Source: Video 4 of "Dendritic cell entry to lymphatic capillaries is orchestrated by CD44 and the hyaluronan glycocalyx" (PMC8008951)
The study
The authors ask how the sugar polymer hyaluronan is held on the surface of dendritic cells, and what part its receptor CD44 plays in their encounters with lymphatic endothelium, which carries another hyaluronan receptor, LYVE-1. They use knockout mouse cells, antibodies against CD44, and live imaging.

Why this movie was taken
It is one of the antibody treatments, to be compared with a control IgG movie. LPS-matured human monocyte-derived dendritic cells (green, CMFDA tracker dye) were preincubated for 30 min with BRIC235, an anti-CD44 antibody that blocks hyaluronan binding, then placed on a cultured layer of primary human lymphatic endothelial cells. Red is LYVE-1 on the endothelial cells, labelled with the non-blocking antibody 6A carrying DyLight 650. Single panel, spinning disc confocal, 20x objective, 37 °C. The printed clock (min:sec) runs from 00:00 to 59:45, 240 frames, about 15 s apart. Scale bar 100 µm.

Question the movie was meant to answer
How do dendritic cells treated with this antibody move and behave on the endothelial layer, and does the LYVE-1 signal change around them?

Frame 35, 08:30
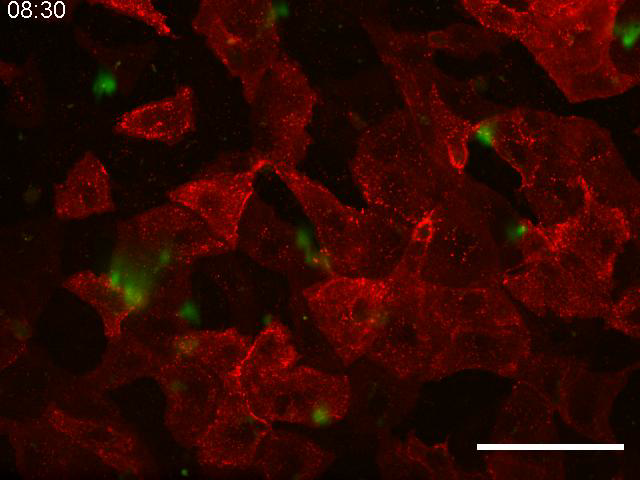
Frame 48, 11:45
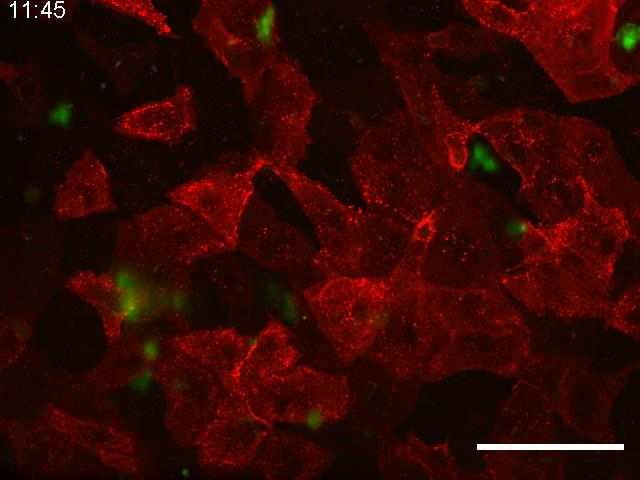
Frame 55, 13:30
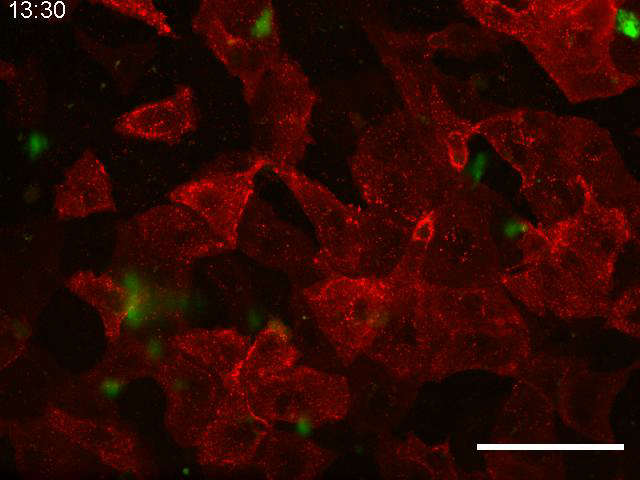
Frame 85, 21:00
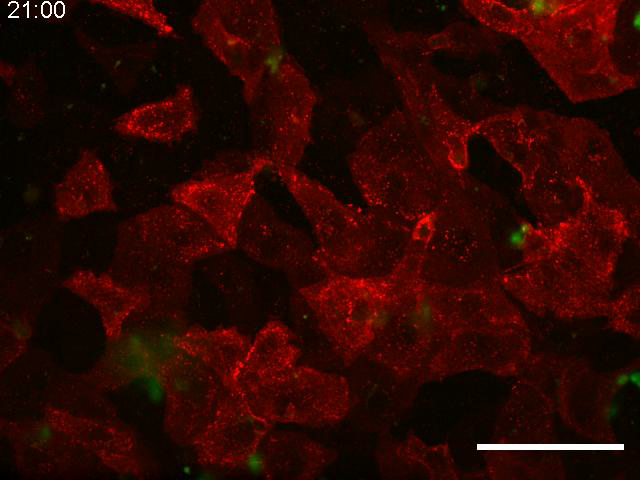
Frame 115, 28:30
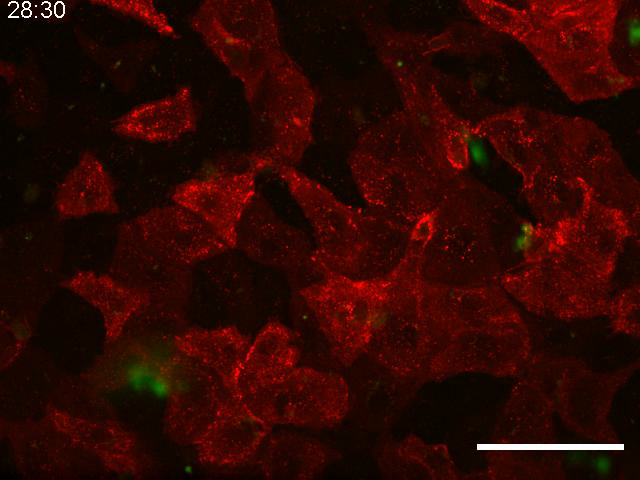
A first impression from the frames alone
Most travelling dendritic cells share one heading, and cell-free fragments drift the same way. Seen: followed across the sheets, most long tracks run toward the lower left of the field. The upper-left cell leaves along a nearly straight line between 05:00 and 17:00. The cell from the upper central strip does the same between about 22:00 and 48:30, and the late right-edge cell between 40:45 and 54:30. A small sharp labelled fragment also moves slowly this way; it seems traceable from about 30:30 to the end, and clearly so from 46:00. The notes used differing directions, mostly from short intervals, to argue for crawling, but the long tracks look much more aligned. Inference: gentle flow or convection may push loosely held cells, so some 'crawling' could be rolling or flow-assisted sliding, while the foothold and cluster resist. If control cells in similar flow move less, weak tethering rather than faster motility would be the antibody effect. A shared chemotactic cue is possible but would not move an inert fragment.

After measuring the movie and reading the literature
Dendritic cells and loose debris drift together
In one antibody movie all of the longest dendritic cell tracks, reported as crawling, point the same way, and most loose specks drift that way too, as they also do in the control movie, so part of the extra distance credited to the antibody is probably weakly held cells being carried or steered by a slow, unintended current.

The decisive tests, beads, a sealed chamber, reversed flow or an actin inhibitor, cannot be run on these movies, and each condition is one field. What follows separates what is seen from what is inferred.

Seen: in the BRIC235 movie every long-moving dendritic cell heads to the lower left (13/13 with net movement above 50 um; 21/24 tracks above 17 um), over an endothelium that stays still to half a pixel. Loose specks follow: 8 of 9 distinct moving particles share the heading and one does not. The clearest speck covers 212 um at 6.7 um/min from frame 113, and its wandering about that drift gives one diffusion constant from 15 seconds to 8 minutes, as expected of a loose particle in a steady current.

The control IgG movie shows the same: 19/19 long-moving cells and 6/6 specks, at a heading about 30 degrees different from the BRIC235 movie for both kinds of object. So the drift is not an antibody effect. Control cells resist it more: 16/63 shorter movers go upstream. A third movie, with non-blocking antibody, shares a heading but lacks a fixed reference. The IM7 movie has none (R=0.09).

With BRIC235, five-minute displacement along the drift is 14.4 um against 2.5 um in control, and larger in all 18 settings I tried. Across the drift it is 7.6 against 5.1 um; this smaller excess is significant in many settings, which overturned my first reading that it was absent. 

Inferred: a weak current carries or steers cells that have lost their hyaluronan tether. It is not the whole antibody effect. Cells also seem freer in other directions, their residual motion often exceeds passive diffusion, and IM7 cells move more across the axis than control without any common drift. The current may also have been stronger in the BRIC235 field (p=0.07). Flow-biased crawling remains a serious rival.

The paper plots the aligned tracks in Fig 3C and describes the effect as crawling further. The panel also draws the speck as a cell: 8/8 track ends match its path within 4 px. One control pair that moves about 100 um is drawn in short pieces. Whether either affects the ninefold figure is unknown. Fig S5 concerns surface levels and fixed-cell cups, not motion. The Methods describe no flow or drift correction.

Adhesion-dependent response to imposed flow is known in other leukocytes. What is left as new is this unintended case, chiefly a caution about reading path length as crawling.

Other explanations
1) Active crawling biased by weak flow, only debris passive: about 25%, raised after a check. For: across-axis excess, residual motion, shape change; downstream leukocyte migration under imposed flow is known. Against: nothing direct; not excluded.
2) Crawling up a shared chemical gradient as main cause: about 10%. Against: 8/9 and 6/6 debris share the heading; IgG cells too; Methods mention no gradient. 
3) Stage drift: <2% in Videos 4 and 1 (endothelium <0.5 px). Not excluded in Video 5.
4) Tilted stage: about 5%. The fragment's drift implies about 3 fN, near its whole buoyant weight (inference, size and density assumed), so small tilt cannot move it; for cells it could contribute.
5) Debris riding on unlabelled cells: about 5%. Against: flat diffusion, several particles, two movies. No bright field to check. Riding on labelled cells is against the distances in a check, except one at 19 px.
6) Tracker or chance: <2%. Same tracker gives R=0.09 in Video 3.

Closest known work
Nearest opened: PMC10651737 (passages), a review of leukocytes migrating up or down an imposed flow depending on their adhesion. Same: adhesion sets the response to flow. Left as new: an unintended very weak current, dendritic cells on lymphatic endothelium, CD44 blockade, and that published 'crawling' tracks follow the heading of debris.
PMC8008951 (opened): the source; longer paths after blockade, no heading or debris.
PMC11926218 (opened, passages): LYVE-1-hyaluronan sliding bonds suited to low shear; no directed drift in cell tracks.
PMC13299323 (abstract only): CD44-hyaluronan-dependent monocyte interactions in a flow chamber; imposed flow, different cells.
PMC6440485 (abstract only): dendritic cell arrest inside lymphatic capillaries in vivo.
Searches on passive drift or convection in migration assays found nothing relevant; that is a limit of the search, not proof of absence.

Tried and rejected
Claim that BRIC235 leaves movement across the drift unchanged: first seen (p=0.20), not robust, withdrawn. First debris list of 19: contaminated by jitter and repeats, cut to 9. Floating out-of-focus clumps as flow tracers: unusable. Fragment before frame 110: backward track locks on background. Residual diffusion to sort active from passive: suggestive only. Total path length: no difference, jitter-dominated. Video 7: too small and crowded.

